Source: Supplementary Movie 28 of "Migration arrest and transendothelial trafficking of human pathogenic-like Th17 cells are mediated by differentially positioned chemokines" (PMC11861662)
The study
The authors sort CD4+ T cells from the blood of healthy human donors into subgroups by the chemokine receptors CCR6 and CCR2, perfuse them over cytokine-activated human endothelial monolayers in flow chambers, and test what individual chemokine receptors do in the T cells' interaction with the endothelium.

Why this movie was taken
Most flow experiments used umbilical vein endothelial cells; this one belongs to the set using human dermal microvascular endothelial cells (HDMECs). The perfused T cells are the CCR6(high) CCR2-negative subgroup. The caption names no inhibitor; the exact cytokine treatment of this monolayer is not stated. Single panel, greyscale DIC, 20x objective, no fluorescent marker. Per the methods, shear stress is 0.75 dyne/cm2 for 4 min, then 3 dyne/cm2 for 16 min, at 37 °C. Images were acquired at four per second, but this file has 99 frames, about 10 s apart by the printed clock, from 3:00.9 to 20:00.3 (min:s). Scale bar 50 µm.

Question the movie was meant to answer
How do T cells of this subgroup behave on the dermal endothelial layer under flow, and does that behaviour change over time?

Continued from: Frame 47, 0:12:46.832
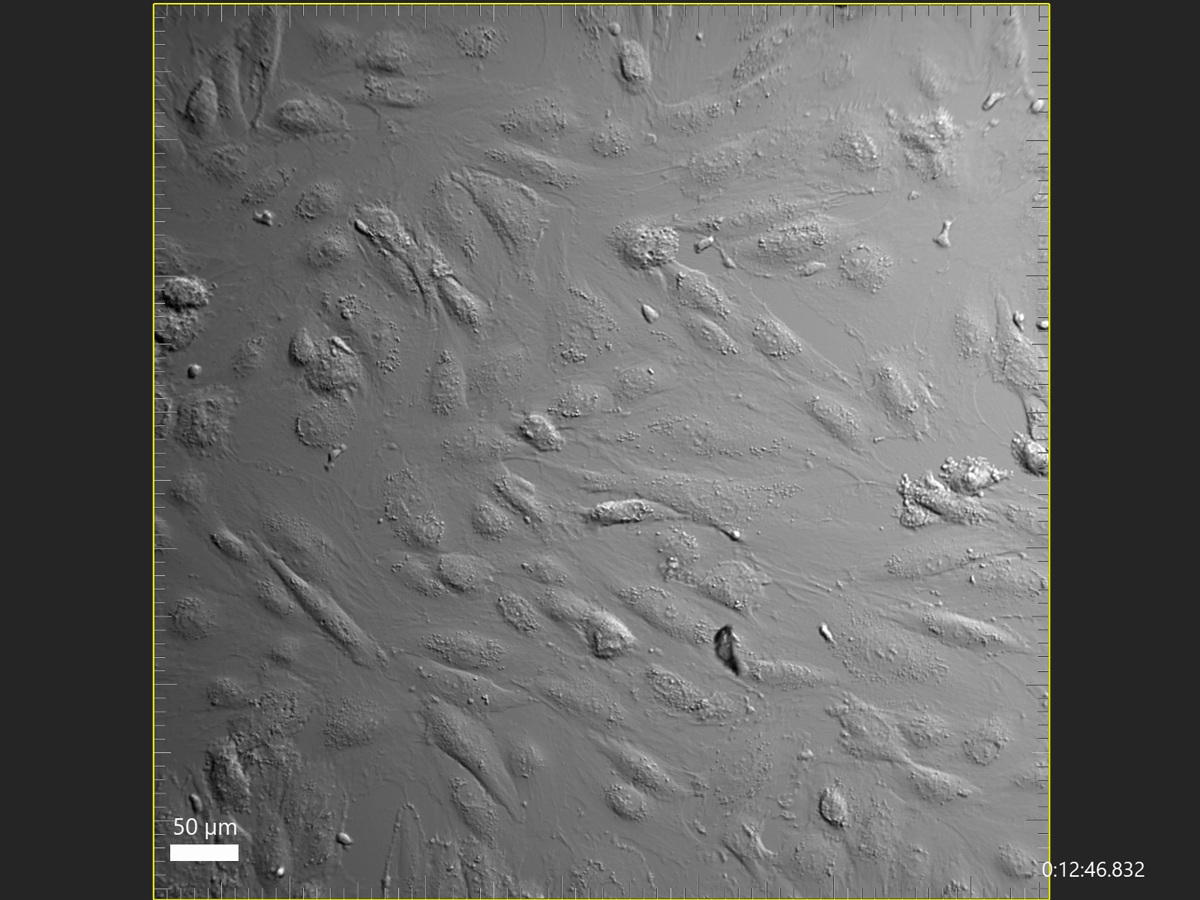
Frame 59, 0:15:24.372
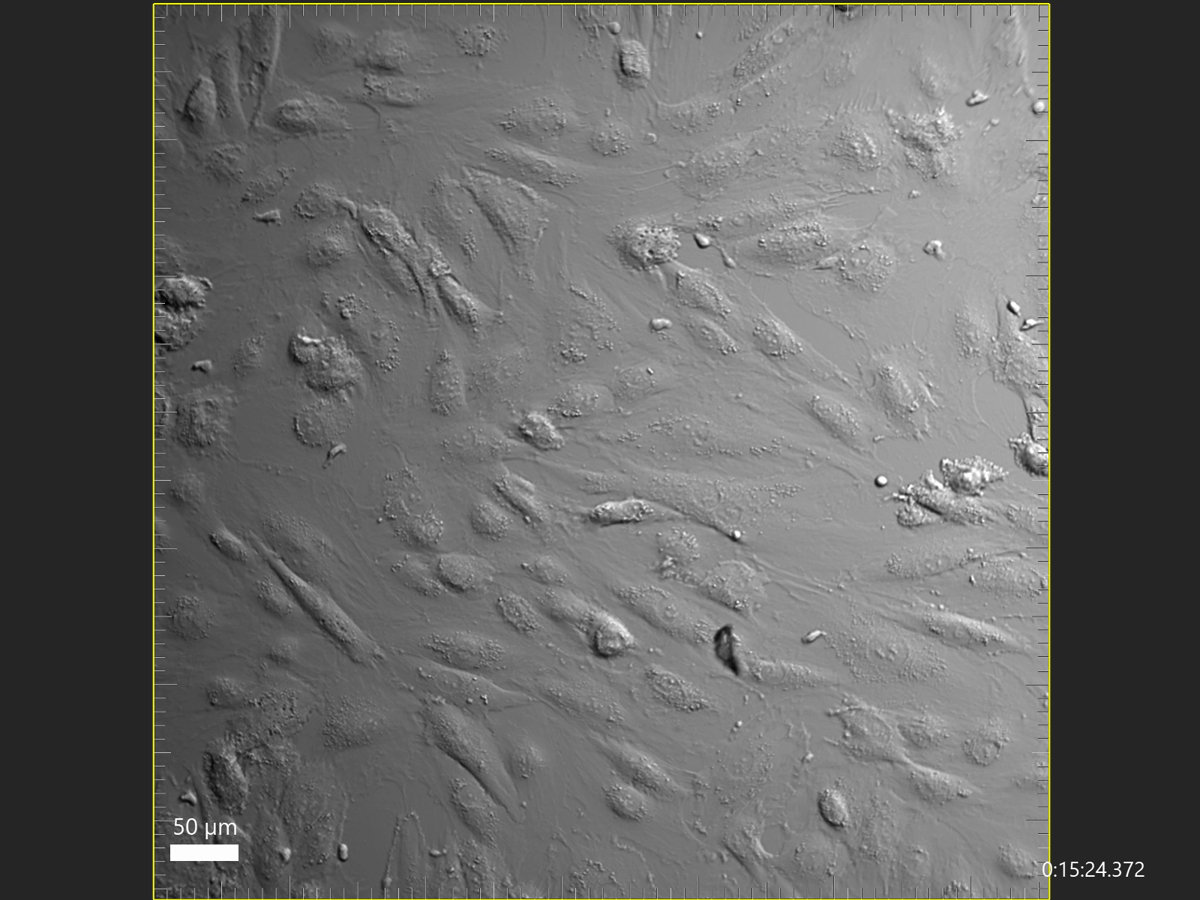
A second T cell appears to cross, while others make slow, exploratory crawls. The bright body beside the thick endothelial cell flattens between about 13:00 and 13:52, losing roughly half its relief, and becomes a smooth, low-contrast lobe. It then crawls toward a neighbouring nuclear region. Loss of the edge shadow while the cell keeps moving is the look expected of passage beneath endothelium. The first cell to cross continues under the layer, squeezed between two granular nuclear regions and almost 20 µm from where it lay at 12:07.

Over the thin endothelium, the forked cell becomes three-pronged by about 14:05, then compacts, ending roughly 10-15 µm from its start. Another cell extends, turns and ends about 10 µm away in a different direction. Their net pace, around 5 µm per minute, fits crawling, with competing actin protrusions probably preventing a lasting front. The cell beside the thin endothelial process rounds its body while the process stays put, as expected if the two are separate.

A round cell appears beside the clumped endothelial cells by 14:32, moves about 20-25 µm in the next 26 seconds, then holds nearly still. It may be newly captured or released from the clump; its brief stop does not prove integrin arrest. No new endothelial gap opens.

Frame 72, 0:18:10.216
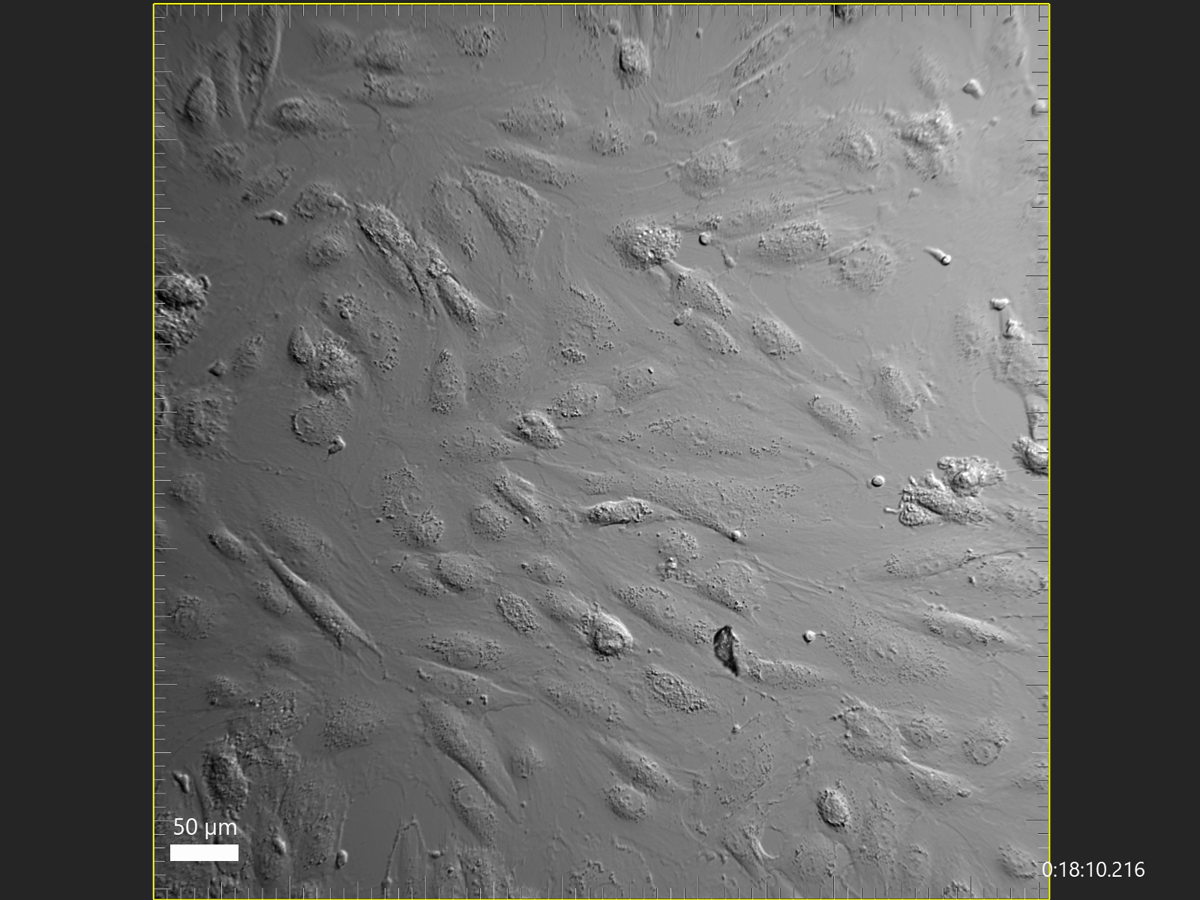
The two T cells that crossed move on beneath the endothelium, while those still on top crawl slowly or let go. The second reaches the neighbouring nuclear region by about 16:03, and endothelial granules come to lie over its smooth body, strengthening the case that it is underneath. The first stays wedged, long and faint, between two nuclear regions.

The rod-shaped T cell on a granular clump does not cross. It stretches off the clump in the direction of flow, moving about 12 µm from 16:41 to 17:20, and is gone by 17:33, probably detached. The smooth oval left there is an endothelial structure that was present before.

Another T cell turns star-shaped, moves roughly 15 µm to the edge of a nuclear region and compacts into a stubby, two-lobed body. Rounding on top or the start of crossing could each explain this.

Over the thin endothelium, the compact three-pronged cell resolves into a rod about 20 µm long, probably as one actin front wins over its rivals. A teardrop-shaped cell instead rounds up, so polarity remains reversible. The round cell beside the clump has held almost still for about three minutes without spreading. The endothelium opens no new hole; where the pair once sat, its free edge spreads roughly 10 µm into the bare patch.

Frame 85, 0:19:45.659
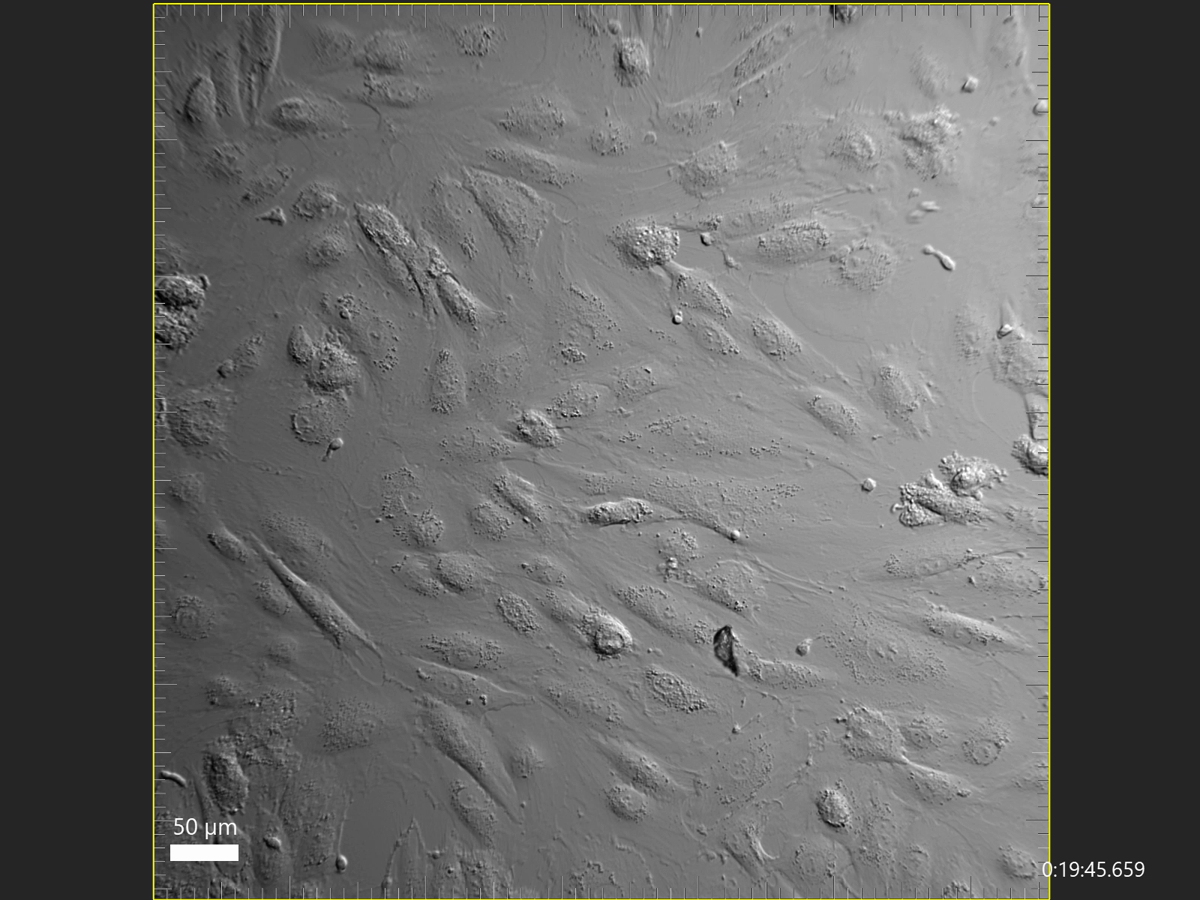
A third T cell now looks to be entering the endothelium, while others on top keep remodelling. The compact cell at the edge of a nuclear region rounds into a small bright ball by about 19:31. A faint, flat lobe, first visible near 18:54, grows from it to about 15 µm by 19:45, running alongside the next nuclear region. Shrinking bright body plus growing low-contrast lobe repeats what the first cell showed before it crossed, so this is probably crossing under way. At another nuclear region, a broad, flattened T cell tucks one end in under the granules; passage beneath is possible there too.

The round cell beside the endothelial clump becomes two-lobed around 19:01, shifts about 7 µm and rounds again, so arrest does not rule out later movement. It was probably slow to organize an actin-driven front. Another cell over the thin endothelium advances roughly 10 µm, at a pace that fits crawling, while the rod becomes a dumbbell about 25 µm long with little net travel, probably because both ends remain anchored.

Adhesion remains reversible for others: one of two neighbours near the layer's edge, still bright at 18:24, has vanished by 18:32, more likely detaching than crossing. A smeared body appearing at 19:45 may be a T cell passing in flow. The endothelium opens no new hole.

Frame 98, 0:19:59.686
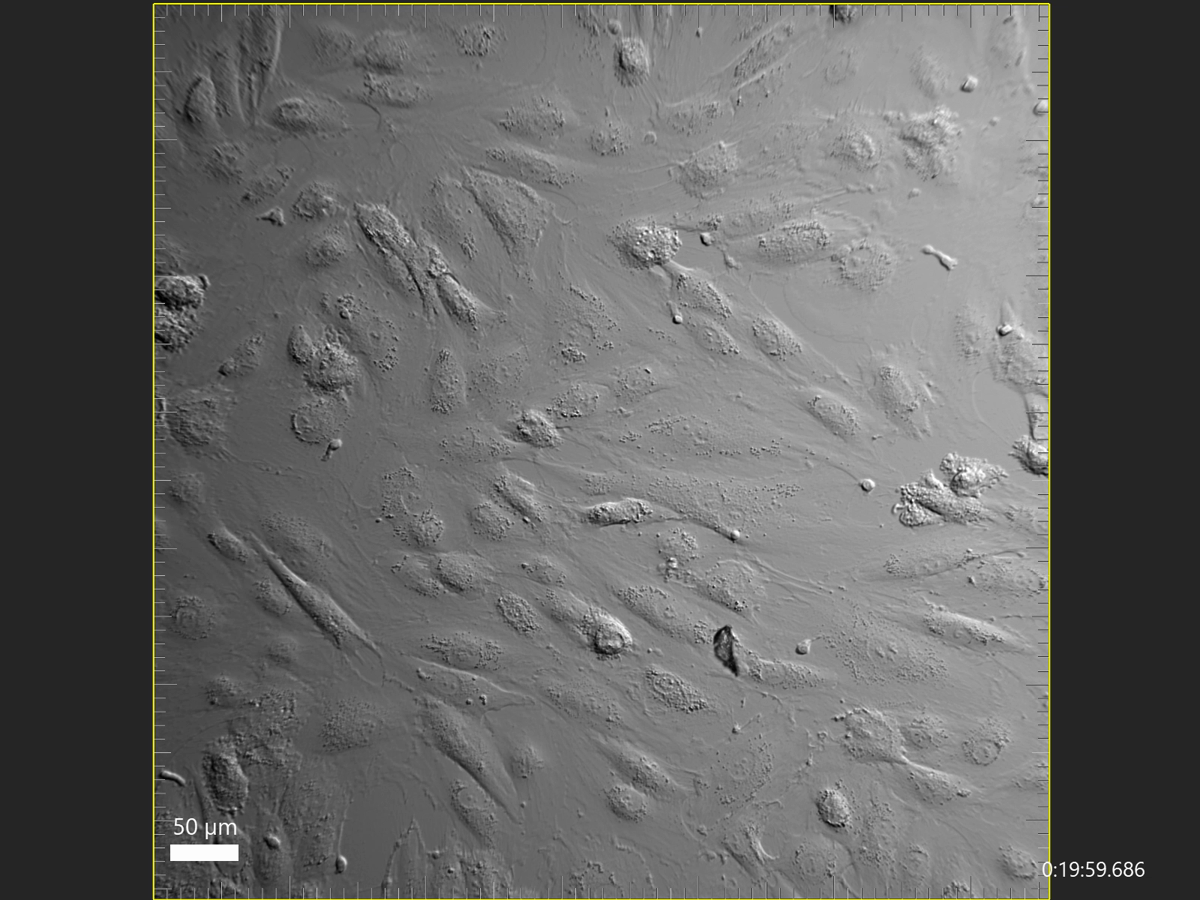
The attached T cells are still reshaping their fronts at the end of the run, while contact with new cells remains fleeting. Over the thin endothelium, the dumbbell-shaped cell narrows and one rounded end splits into a fork by 19:53, with almost no net travel over these 14 seconds. Probably actin is building competing protrusions at that end while adhesions hold the cell against shear, so remodelling again outpaces movement. The cell caught entering the endothelium keeps its bright ball and faint flat lobe, so its crossing is unfinished. The round cell beside the endothelial clump stays put, but the interval is too short to call it inactive.

The smeared body is gone by 19:52, which supports a T cell passing or tethering briefly without lasting arrest.

Over the whole run, many captured cells were lost, and the survivors moved from arrest to polarization and slow, reversible crawling. At least two probably crossed and crawled on beneath the endothelium, and a third had begun, without leaving a lasting hole. Cells of this subgroup can therefore apparently cross without CCR2. How much less often than CCR2-positive cells cannot be read from this movie alone.

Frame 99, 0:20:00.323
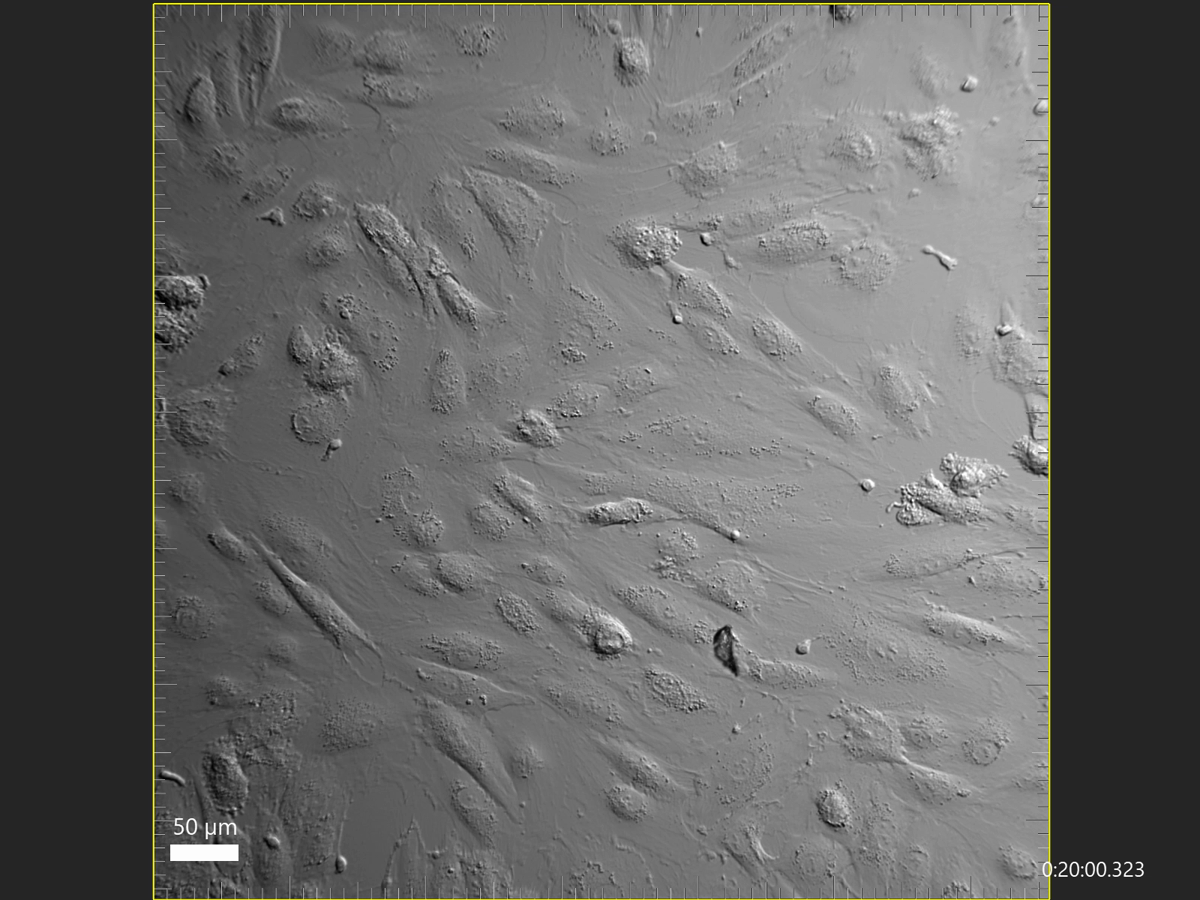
The attached T cells are holding their grip against the flow, with no resolvable step or change of shape in this last 0.6 seconds. The forked cell over the thin endothelium, the round cell beside the endothelial clump, and the cell part-way into the endothelium, with its bright ball and flat lobe, all keep their places and outlines. At around 5 µm per minute, a crawling cell would advance only about 0.05 µm in this time, so stillness here says nothing about whether crawling has stopped. It does separate these cells from any carried by flow, which would have moved visibly.

A knobbly body beside one granular nuclear region changes its outline. It showed the same altered outline at 19:31 and 19:53 and returned each time, so it is probably a loosely held piece swinging in the flow, not a T cell crossing. No new endothelial hole opens. The run ends with two T cells probably beneath the layer, another part-way through, and the rest still on top.

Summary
The inflamed HDMEC layer catches T cells from flow, and a few pass beneath it. In such systems, selectins and VCAM-1 slow the cells, chemokines activate their integrins, and the cells arrest, polarize, crawl and may cross the layer. About thirty mostly round T cells were on or near the layer at 3:00 and about forty at 4:03. By 4:16 only about half of those remained, which fits the programmed rise in shear if the clock starts with perfusion. From about 5:56 attached cells polarized, while several round cells rolled on at roughly 1-7 µm/s, the last of them leaving after 10:02. One cell at an endothelial margin pushed out a flat lobe from 6:09, shrank above it and lay almost wholly flattened by about 11:17. It then crawled against the flow direction between two nuclear regions. A second flattened between 13:00 and 13:52, and a third was part-way in at the end. Cells on top crawled slowly: one moved about 30 µm net between 10:27 and 20:00, about 3 µm per minute, while changing shape repeatedly. Some disappeared abruptly, probably by detaching. The layer had bare patches, but crossings left no lasting hole.

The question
The movie answers much of it. The behaviour changes with time: capture and turnover (3:00), loss of weakly held cells (4:16), polarization and first probing beneath an endothelial edge (6:09 to 7:54), crossing by one cell (about 11:17) and a second (13:52), then slow, reversible crawling on top with a third crossing begun (19:31). Individual cells vary, and some roll, detach or respond late. Crossing is inferred from label-free DIC, without labelled cells or depth. The same sign was used for human T cells under flow and checked by confocal imaging on umbilical vein cells (PMC5869018). Cells described as lacking CCR2 therefore apparently can cross. With no CCR2-positive comparison or receptor blockade here, the movie cannot say how efficiently, or which receptor drives it.

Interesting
1. The crossings differed. The first took about five minutes from lobe to flattened cell and went under a margin beside a bare patch; the second took about one minute beside a thick endothelial cell. Pre-existing edges may offer easy entry, or chemokine may be local. The difference is fairly certain, its cause a guess. Test: image labelled T cells with VE-cadherin and chemokine staining, comparing closed with patchy layers.

2. Two cells about 30 µm apart took different paths. One crossed, while the other withdrew its protrusions, rounded up, slid downstream and was lost between 10:39 and 10:52. Uneven endothelial signals or different T-cell sensitivity could explain this. The events are clear. Test: combine calcium and integrin-activation reporters with chemokine staining at each arrest site.

3. Polarized cells on top forked or became three-pronged or dumbbell-shaped (12:46, 14:05, 19:53) with little net travel. Competing actin fronts, strong adhesion or weak directional cues could explain this. The behaviour is clear, its cause a guess. Test: image F-actin and track cells during partial LFA-1 or VLA-4 blockade, or over patterned chemokine.

